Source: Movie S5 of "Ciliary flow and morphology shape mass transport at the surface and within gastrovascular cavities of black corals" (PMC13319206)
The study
The authors compare two black corals from Gran Canaria, the bushy Antipathella wollastoni and the whip-like Stichopathes sp., using flow imaging, particle tracking and oxygen measurements, to ask how colony shape and surface cilia (about 10 µm long) affect exchange with seawater.

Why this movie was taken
It is part of the close-up description of the ciliated tissue surface. A living fragment appears to be filmed by light microscopy in seawater containing small particles; no ciliary inhibitor is mentioned. The species is not stated for this clip; the text cites it while discussing A. wollastoni. Magenta spots appear to mark detected particles and coloured lines their tracks; the colour code is not given. Single greyscale panel, no labels, clock or scale bar. High-speed microscopy in the paper ran at 420–720 frames per second; the rate here is not stated, and about half the file's frames are repeats.

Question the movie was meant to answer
How do small particles in the seawater behave at and near the ciliated tissue surface?

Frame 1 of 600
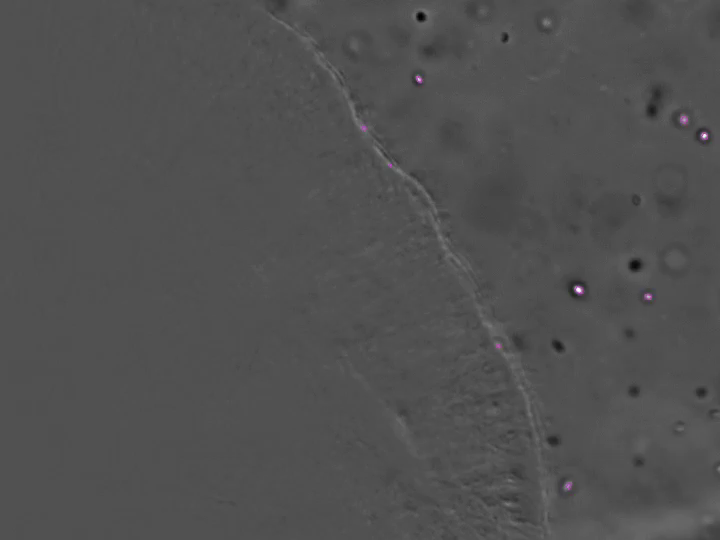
The coral's outer epithelium meets the seawater along the curved edge crossing the field, with tissue on one side and particle-laden water on the other. In anthozoans, epidermal cells typically carry a single cilium each, and fields of these cilia sweep water and mucus along the surface. At this scale viscosity dominates, so water moves near the surface only while it is driven. Beyond the roughly 10 µm ciliary layer, the flow can stir water that oxygen would otherwise cross by diffusion, and can carry food particles toward or past the tissue. The particle tracks should show whether that happens here.

The epithelium looks continuous, and the short fine lines just outside its edge are probably cilia seen in profile. The tissue interior is almost featureless, as if an averaged background had been subtracted; if so, the bright edge line and the streaks inside the lower edge could be left by tissue sitting slightly away from its average position, rather than by beating. A second, blurred surface lies beyond the lowest tissue and could be another part of the coral or the chamber.

Particles lie at several depths, some sharp and others blurred or ringed, and only some are detected. Three detections sit on the edge itself and could be adhering particles or glints from the epithelium. No tracks have been drawn yet, so flow direction and speed remain unknown.

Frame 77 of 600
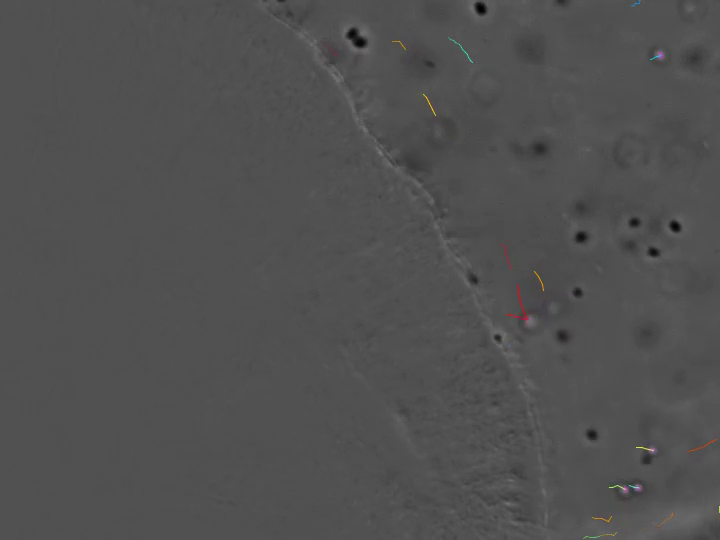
The epidermal cilia are beating, and the water beside them flows along the surface and then outward. A band just outside the epithelium flickers without pause, roughly once every six to eight frames, while the tissue beneath does not; that fits many cilia beating, although single strokes cannot be followed. Particles beside the upper and middle tissue follow its slope, one after another on similar oblique paths, and those beyond the middle tissue move about twice as fast as those beside the upper tissue. Such directed, repeated motion points to sustained flow rather than diffusion, and this gain downstream is expected where successive cilia keep adding push. Background flow in the chamber could still contribute.

Particles farther out and beside the lower tissue turn away into open water. They do so where the stream nears the second, blurred surface, so geometry as well as ciliary drive may bend it.

The two detections on the upper edge stay in place with no particle body visible, so they are better read as glints from the epithelium than as adhering particles. Dark particles now touch the edge, but contact is not proof of capture. The sharp kinks in some tracks may be linking errors between neighbouring particles. The tissue holds its outline, so its bulk movement does not explain the transport.

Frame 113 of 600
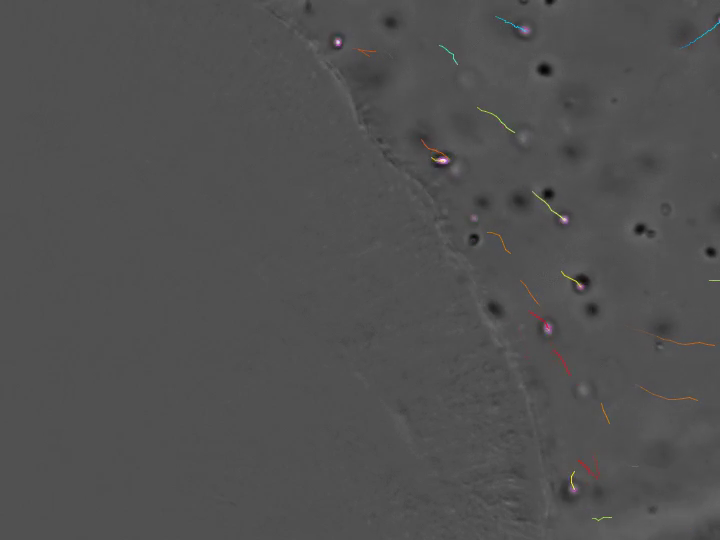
The flow persists in the same direction, and the water close to the epithelium appears to be its fastest part. Over equal intervals, particles sliding past the middle of the tissue edge cover roughly one and a half to two times the distance of a pair farther out, which moves together and gradually bends toward open water. Water merely pushed past a passive wall would be slowest beside it, so this profile strengthens the case for drive by epidermal cilia over chamber flow. Particles at different depths make the comparison approximate.

New particles keep arriving from upstream beside the upper tissue, while others leave on outward-curving tracks, so surface water is being replaced. That should thin the stagnant layer limiting oxygen exchange, although oxygen is not measured here.

The two dark particles touching the edge earlier have left those spots, and others now lie there. These contacts look brief, more like passage along the surface than capture, though overlap in depth could mimic contact.

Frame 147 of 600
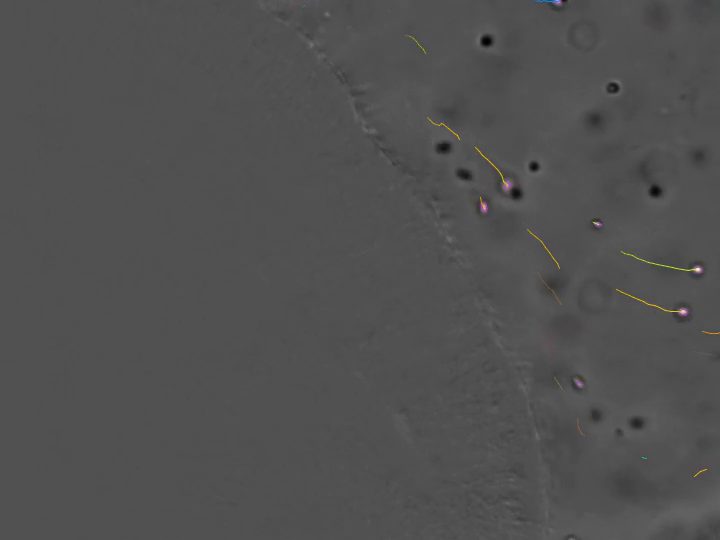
The current along the epithelium keeps its direction, and its speed falls off more steeply with distance than the last comparison showed. One sharp particle well out from the upper tissue creeps steadily outward, while a tracked particle closer to the surface covers between two and three times its distance in the same time. That gradient again fits a moving ciliary carpet dragging viscous water along, although differences in depth still blur the comparison and individual beats are not resolved here.

The surface stream also keeps leaving the tissue. Two neighbouring particles beyond the middle edge move outward on nearly parallel paths, and a dark particle beside the lower-middle edge appears to be swept both along and away from it. By the end no obvious dark particle sits on the edge, which supports transit rather than capture. Replacement water must come from upstream or other depths. Several fast particles near the edge have broken tracks or none, so the tracks probably underrepresent the near-surface flow.

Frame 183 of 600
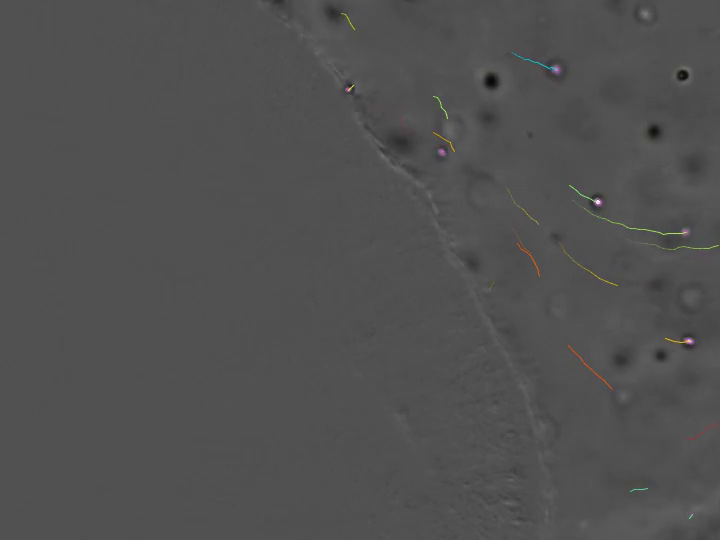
The near-surface current is steady enough to act as a fixed path: beyond the middle of the tissue, three particles in turn follow almost the same curved route from alongside the epithelium into open water. Continuous propulsion by many epidermal cilia, rather than occasional strokes or disturbances, would sustain such a stream.

The speed gradient now shows within what is probably one particle's path. Leaving the middle edge, it covers about a third less distance per interval once farther out, while particles well beyond the upper tissue are several times slower than it was near the edge. A few outer paths level off or tilt slightly back upstream, hinting at recirculation, although no return to the tissue is visible.

Particles also pass through focus, some sharpening and others fading into rings, so the exchange is three-dimensional and probably draws in water from other depths. On the upper edge a dark particle slides in along the surface, slows, shrinks to a small sharp body and ends in apparent contact with the epithelium. It has therefore passed through the thickness of the ciliary layer, as seen in projection; whether it is held is not yet known, and capture remains undemonstrated.

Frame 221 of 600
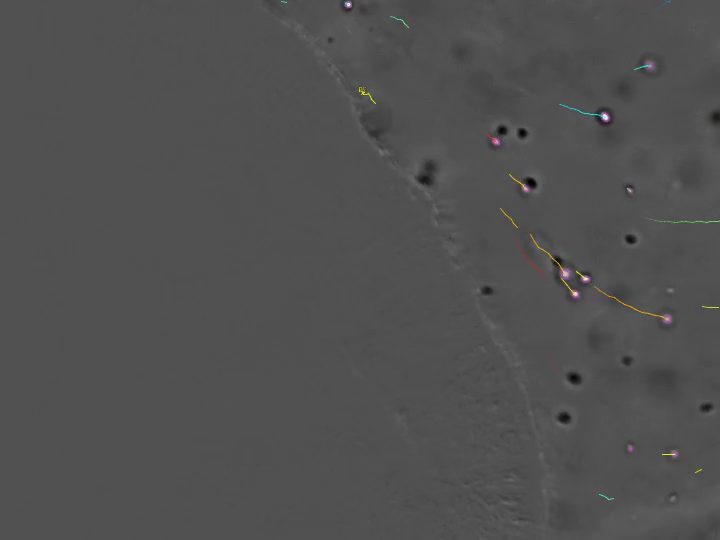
The epithelium briefly held a particle and then let it go. The particle that had slid in stays on the upper edge for about ten frames, then a sharp particle appears just off the surface, still within the ciliary layer. It jitters there nearly in place for about twenty frames while neighbouring water keeps streaming past, then moves downstream, fades through focus and its track ends. If this is one particle, it was probably slowed by cilia or surface mucus, although a slow pocket of flow or a different depth could also stall it. The contact looks real, but the particle escaped and was not captured.

The surface stream also brought in a tight group of particles, which crossed beyond the middle edge and turned outward together. Their spacing widened only slightly, so they probably share a similar flow layer, or mucus links them loosely. Meanwhile, a particle farther out from the upper tissue creeps outward at a steady, two- to threefold lower speed, so the driving flow has not visibly changed.

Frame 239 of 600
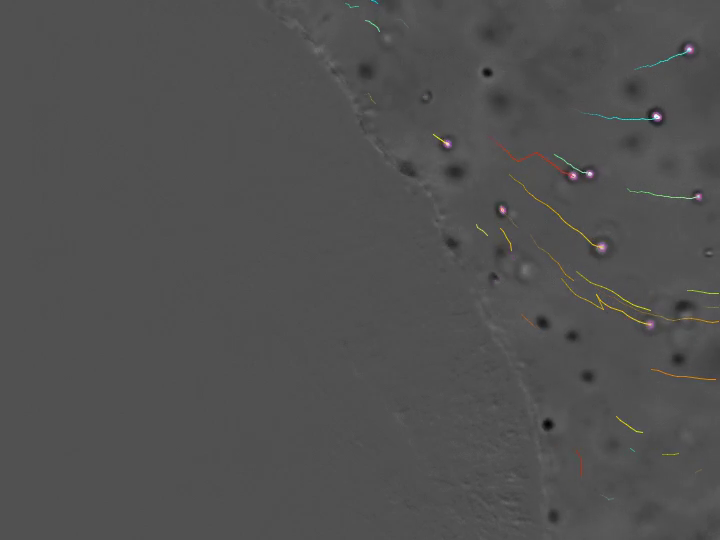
The water leaving the epithelium is also moving through depth, and mostly in one sense. Near the middle edge, several particles start dark, sharpen into bright spots and then fade to pale rings as they move outward; a pair carried off the tissue shows the whole sequence. The order repeats in different groups, so it probably reflects a steady three-dimensional stream, perhaps because the ciliated surface curves away above or below focus. Which way along the depth axis cannot be told.

This also explains the kinked tracks: as one member of a trio fades, its track jumps to a neighbour just becoming bright, which supports linking errors. The other two members keep nearly the same spacing, with no sign of turbulent mixing.

A particle sliding off the mid-upper edge travels about three times as fast as two farther out, one of which drifts back slightly upstream. That sustained gradient still fits ciliary drive with some recirculation, and no new capture is visible.

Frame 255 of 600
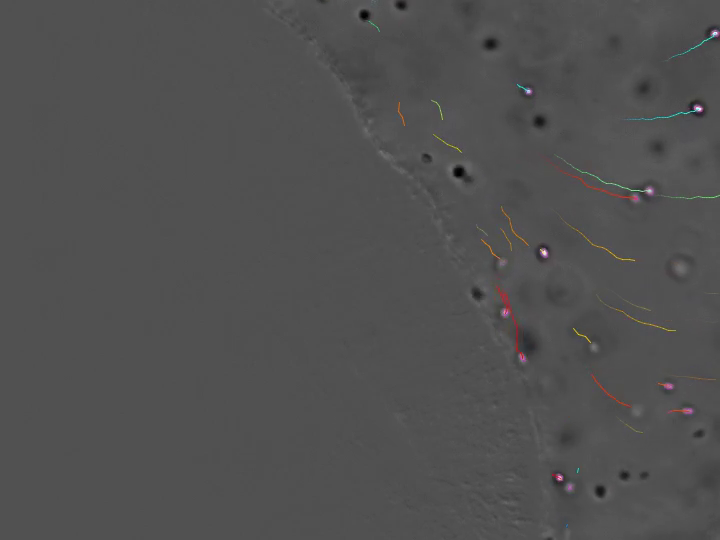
The ciliated epithelium keeps driving the same stream, and particle motion through depth also seems faster close to it. Just off the middle edge, particles turn from dark to bright to a faint ring within part of this interval, while the neighbouring pair farther out stays bright throughout. Fast focus crossing near the tissue probably helps explain why tracks there are short, so the drawn tracks still underrepresent the layer where exchange should be strongest. Particle size could contribute.

Along the lower-middle edge, a tracked particle covers nearly twice the pair's distance in the same time and roughly three times that of an outer one. A broad, blurred dark body sweeps along the same edge without a clear pause and moves downstream and outward; it may be an out-of-focus clump, carried past rather than held.

The two outermost tracked particles now both bend back upstream, strengthening the hint of recirculation, though neither is seen returning to the tissue.

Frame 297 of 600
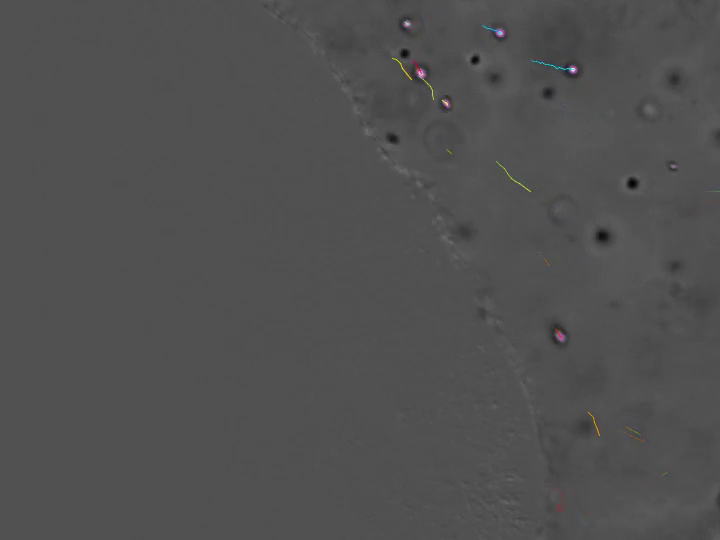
The stream along the epithelium keeps its course while its particle load changes. Most of the particles beside the middle and lower tissue are carried away, and a new string arrives along the upper edge. That clearance leaves no obvious build-up on the surface, as expected if ciliary drive replaces water faster than particles settle, although the supply is clearly patchy.

Beside the lowest visible tissue, within the ciliary layer, one sharp particle stays almost in place for about fifteen frames while others stream past, steps a short way downstream, lingers again and then vanishes after about twenty-five frames in all. Its looped track follows a particle that is visible throughout. Cilia or mucus may have held it briefly, but a slow pocket of flow fits too; neither capture nor release was seen.

Elsewhere, tracked particles off the middle edge travel two to three times as far per interval as one well out from the upper tissue. They again pass from dark to bright to faint, while an outer particle stays dark for longer. No returning flow appears, so recirculation remains only a hint.

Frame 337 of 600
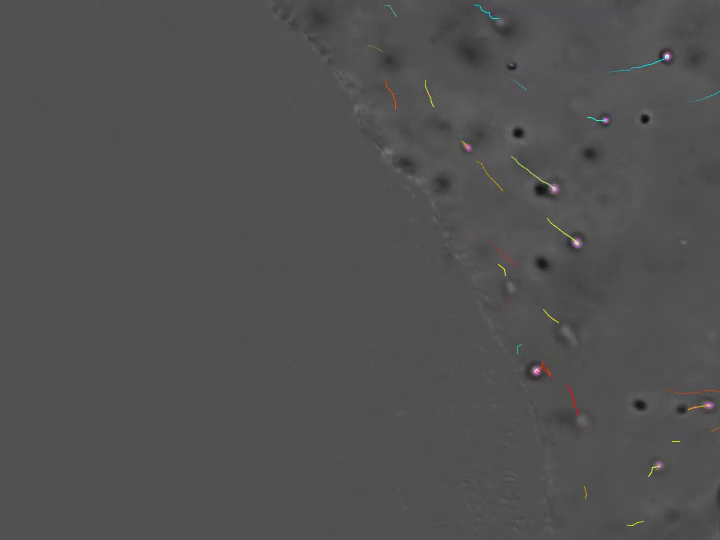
The epithelium's stream redistributes its new load within this interval: the string that had arrived along the upper edge spreads past the middle and lower tissue, while other particles turn outward. Supply comes in pulses, but the stream carries each one along a similar route, as continuous ciliary drive would.

The hint of recirculation is stronger. One outer particle, followed throughout, first drifts outward and slightly downstream, then bends upstream at nearly constant speed; a second one farther out also tilts upstream before leaving. This suggests that the surface current drives a broader turning flow, although return to the tissue is still unseen and nearby surfaces or chamber walls could shape it. Particles leaving the middle edge move about twice as fast as the first.

Beside the lower edge, a pair slides along the tissue and the track jumps from leader to follower. A dense zigzag near the upper edge has the same cause, as successive particles pass through focus at one place. Such tracks cannot be read as particles turning back. No capture is evident.

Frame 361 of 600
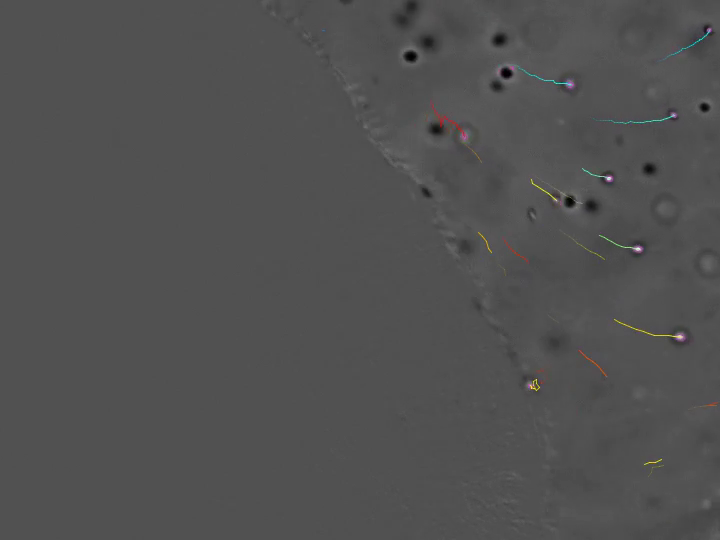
The epithelium now holds up one particle at its surface, and possibly a second, while driving the neighbouring water past them. Beside the lower edge, a particle that was sharp at the start slides slightly downstream, then probably stays there, jittering within a small loop through the last several moments. A dark body on the mid-upper edge also shifts little while others stream outward. Cilia or mucus could be holding them, but particles within the ciliary layer might also stall because forward and recovery strokes nearly cancel there. Neither has been carried into the tissue, so capture is still unproven. The earlier statement that water is fastest closest to the epithelium fits best just beyond the cilia, not among them.

Three outer particles add to the evidence for a turning flow: the innermost path levels off, the middle one tilts slightly upstream, and the outermost bends clearly upstream. They move two to three times slower than a particle leaving the middle edge. No return to the tissue is visible.

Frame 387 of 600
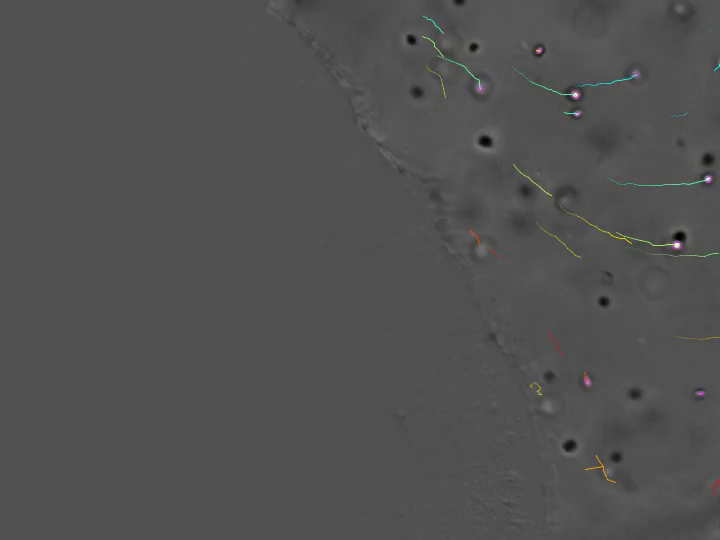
The epithelium's surface layer releases what it seemed to hold. The dark body on the mid-upper edge first creeps along the surface, then moves about three times as far per interval once clear of it, passing from dark to bright to a pale ring as it leaves. It was therefore in slow transit, not stuck. This supports a sluggish layer at the cilia with a faster stream just beyond, although mucus could also have slowed it. The jittering particle beside the lower edge disappears and its looped track fades; release or loss of focus is likely, and capture is not shown.

Farther out, the stream appears to slow as it enters open water. Followers in a small trio close on their leader until the three nearly touch, as expected when water nearer the tissue moves faster, though differing depths could contribute.

Outer paths still level off or bend upstream, and a new group arrives along the upper edge, so the circulation looks unchanged.

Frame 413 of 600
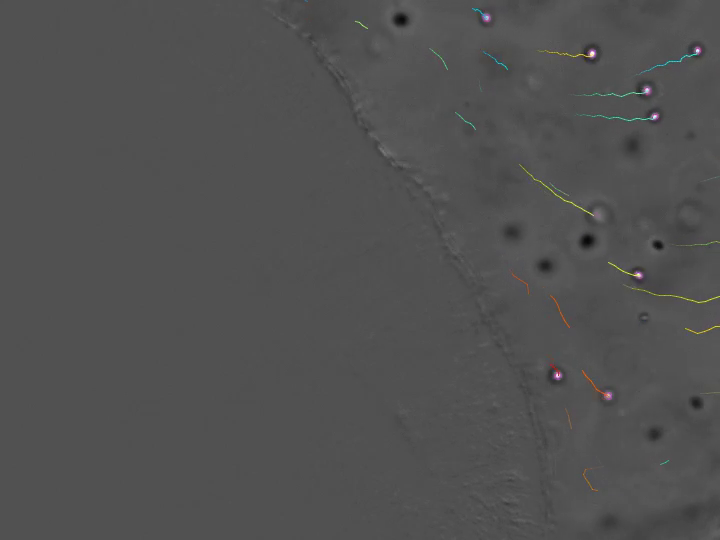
The epithelium keeps driving the same current, now with the clearest layering of speed. Particles just off the lower-middle edge cover roughly three to five times the distance per interval of those beyond the upper tissue, while one leaving the middle edge moves at an intermediate speed. Such a graded decline fits viscous water dragged along by a moving ciliary carpet, though crowded particles make some near-edge matches inferred and their depths may differ.

Farther out, the stream fans as it slows. Two particles that began close together run outward with their spacing growing by nearly half; the one farther downstream pulls slightly ahead while its partner tilts upstream. A third bends upstream more clearly, supporting a broad turning flow, still without visible return to the tissue.

The particle beside the lower edge has not reappeared, and no obvious dark body remains on the surface. The upper edge is now sparsely supplied, yet the current persists, so particle load and water movement vary separately. No capture is evident.

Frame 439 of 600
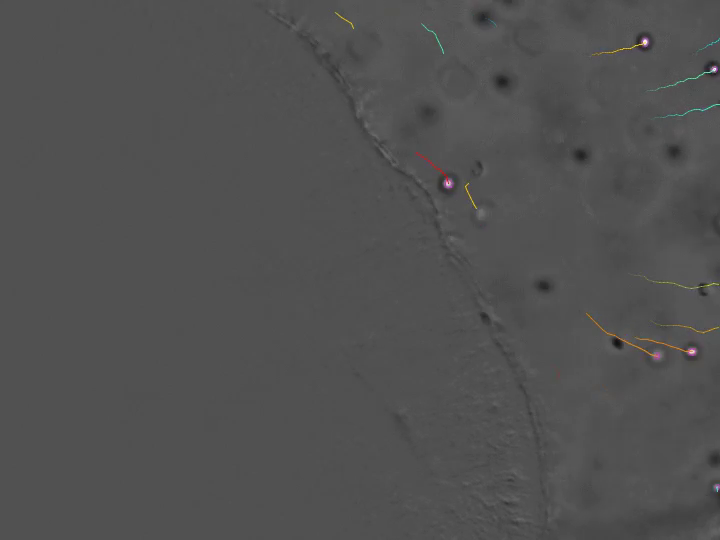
The epithelium keeps its stream running as one group of particles leaves and another arrives. Three particles off the middle edge travel downstream and outward, and two sharpen from dark to bright at similar positions, again marking a fixed path through depth. The one starting nearest the tissue covers the most ground, about half as far again as the outermost, and closes on the particle ahead. This shear within one group fits drag from a ciliary carpet, though depths may differ.

The turning flow gains its most consistent support so far: three neighbouring outer particles that had been moving nearly straight out all now bend upstream. A shared turn makes individual wandering or tracking error unlikely, but return to the tissue remains unseen and chamber walls could shape it.

A new group slides off the upper edge, its leading members moving roughly three to four times as fast as an outer particle. The lower edge has nearly cleared. A dark body now lies on the lower-middle edge, too recently to distinguish contact from overlap.

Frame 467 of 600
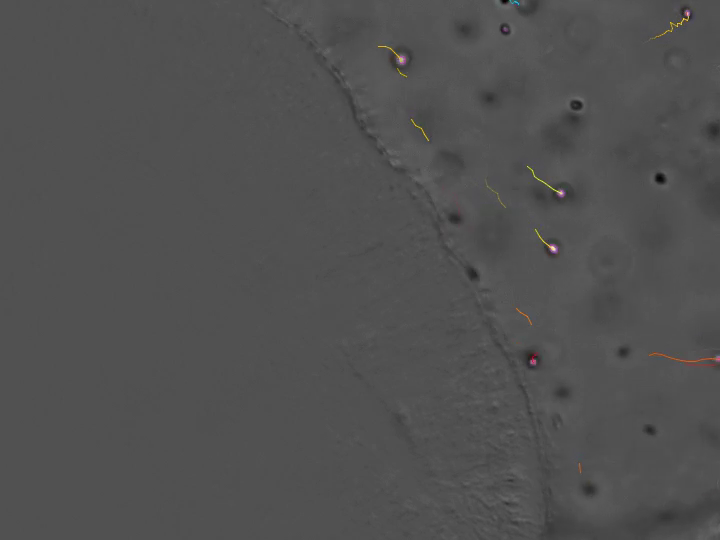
The epithelium passes a series of particles along its lower-middle edge rather than holding them. The dark body touching that edge at the start shifts only slightly at first, then probably slides downstream several times faster, and others follow the same route before moving off the tissue. Slow contact followed by quick departure again fits a sluggish ciliary layer with faster water just beyond, though crowding makes identities uncertain. No capture is evident.

Water speeds still grade away from the surface. Particles just off the lower-middle edge move about three times as far per interval as two outer ones, which travel in parallel at steady speed, while a pair between them moves at intermediate speed.

Beyond the upper tissue, the turning flow shows more of its structure. Particles near the epithelium head downstream, one farther out only creeps, and the outermost bends strongly upstream. The slow one may lie near the centre of a recirculating eddy driven by the cilia and perhaps shaped by the chamber. Return to the tissue remains unseen.

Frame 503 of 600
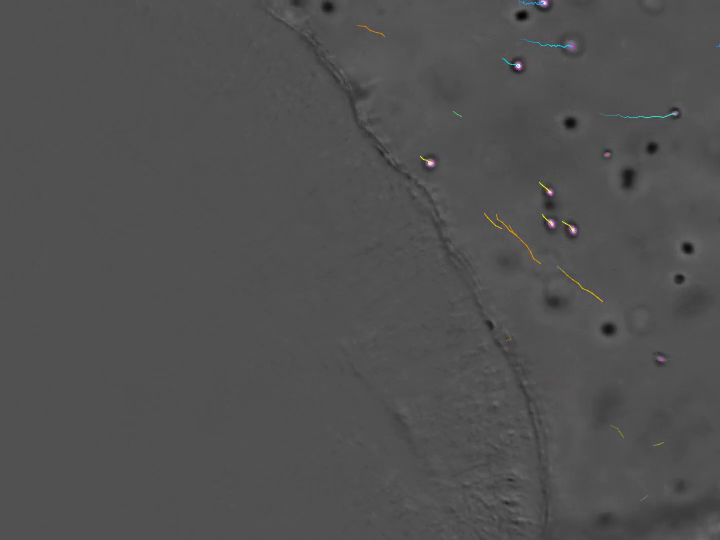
A particle crosses the ciliary layer to the epithelium and then travels against the stream. Beside the lower-middle edge, it slides in from upstream and sharpens about halfway out through the layer. It settles inward and, once close to the epithelium, creeps upstream at roughly one frame-to-frame step for every six or seven taken by its neighbours in the fast water outside. It reaches the edge and barely moves over the last moments. Return flow beneath the ciliary tips, recovery strokes or mucus could do this, so the layer may locally run backward as well as slowly. The cilia themselves offer a reason: along much of the edge the stripes in their flicker travel mostly upstream, opposite to the water. That fits either backward recovery strokes or a metachronal wave running against the effective stroke (the antiplectic pattern, PMC11048255), though single cilia are not resolved. Overlap in depth remains possible, and contact is still not ingestion.

The outer stream is unchanged. Three particles beyond the middle edge turn from dark to bright together, slow by about a fifth as they move outward, and still cover nearly twice the distance of an outer particle heading almost straight out. Another particle instead speeds up as it leaves the mid-upper edge, again fitting faster water just beyond the cilia.

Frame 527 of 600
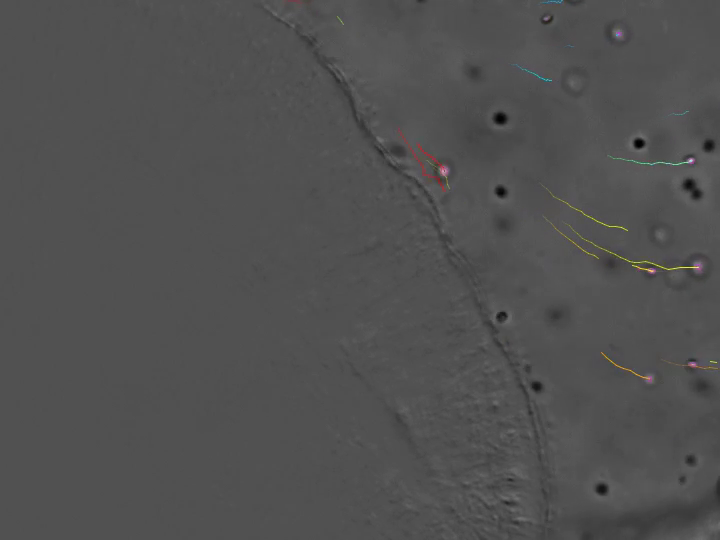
The ciliary layer moves its particle from a slow, backward-running base to a forward-running outer part. The particle keeps creeping upstream along the lower-middle edge, then almost stops and blurs. It next darkens and steps outward from the same spot, continuous from one frame to the next, and heads downstream. The first step outward is about ten times its creeping pace, and within a few frames it has covered as much ground as its recent upstream creep. It still lies within the depth of the ciliary layer, so it has left the epithelial surface but not yet the cilia. This fits backward motion near the ciliary bases and forward flow nearer the tips, as recovery and effective strokes would produce; a newcomer at another depth cannot be fully excluded. No capture is visible.

The wider stream is unchanged. Of the trio leaving the middle edge, the member nearest the tissue fades first and the leader last, after turning outward at nearly constant speed, so slowing in open water is not universal. The leader moves about one and a half times as fast as a particle farther out, whose path levels off. Beside the mid-upper edge, particles pass about twice as fast as that outer one. Their kinked tracks probably join successive particles rather than show reversals.

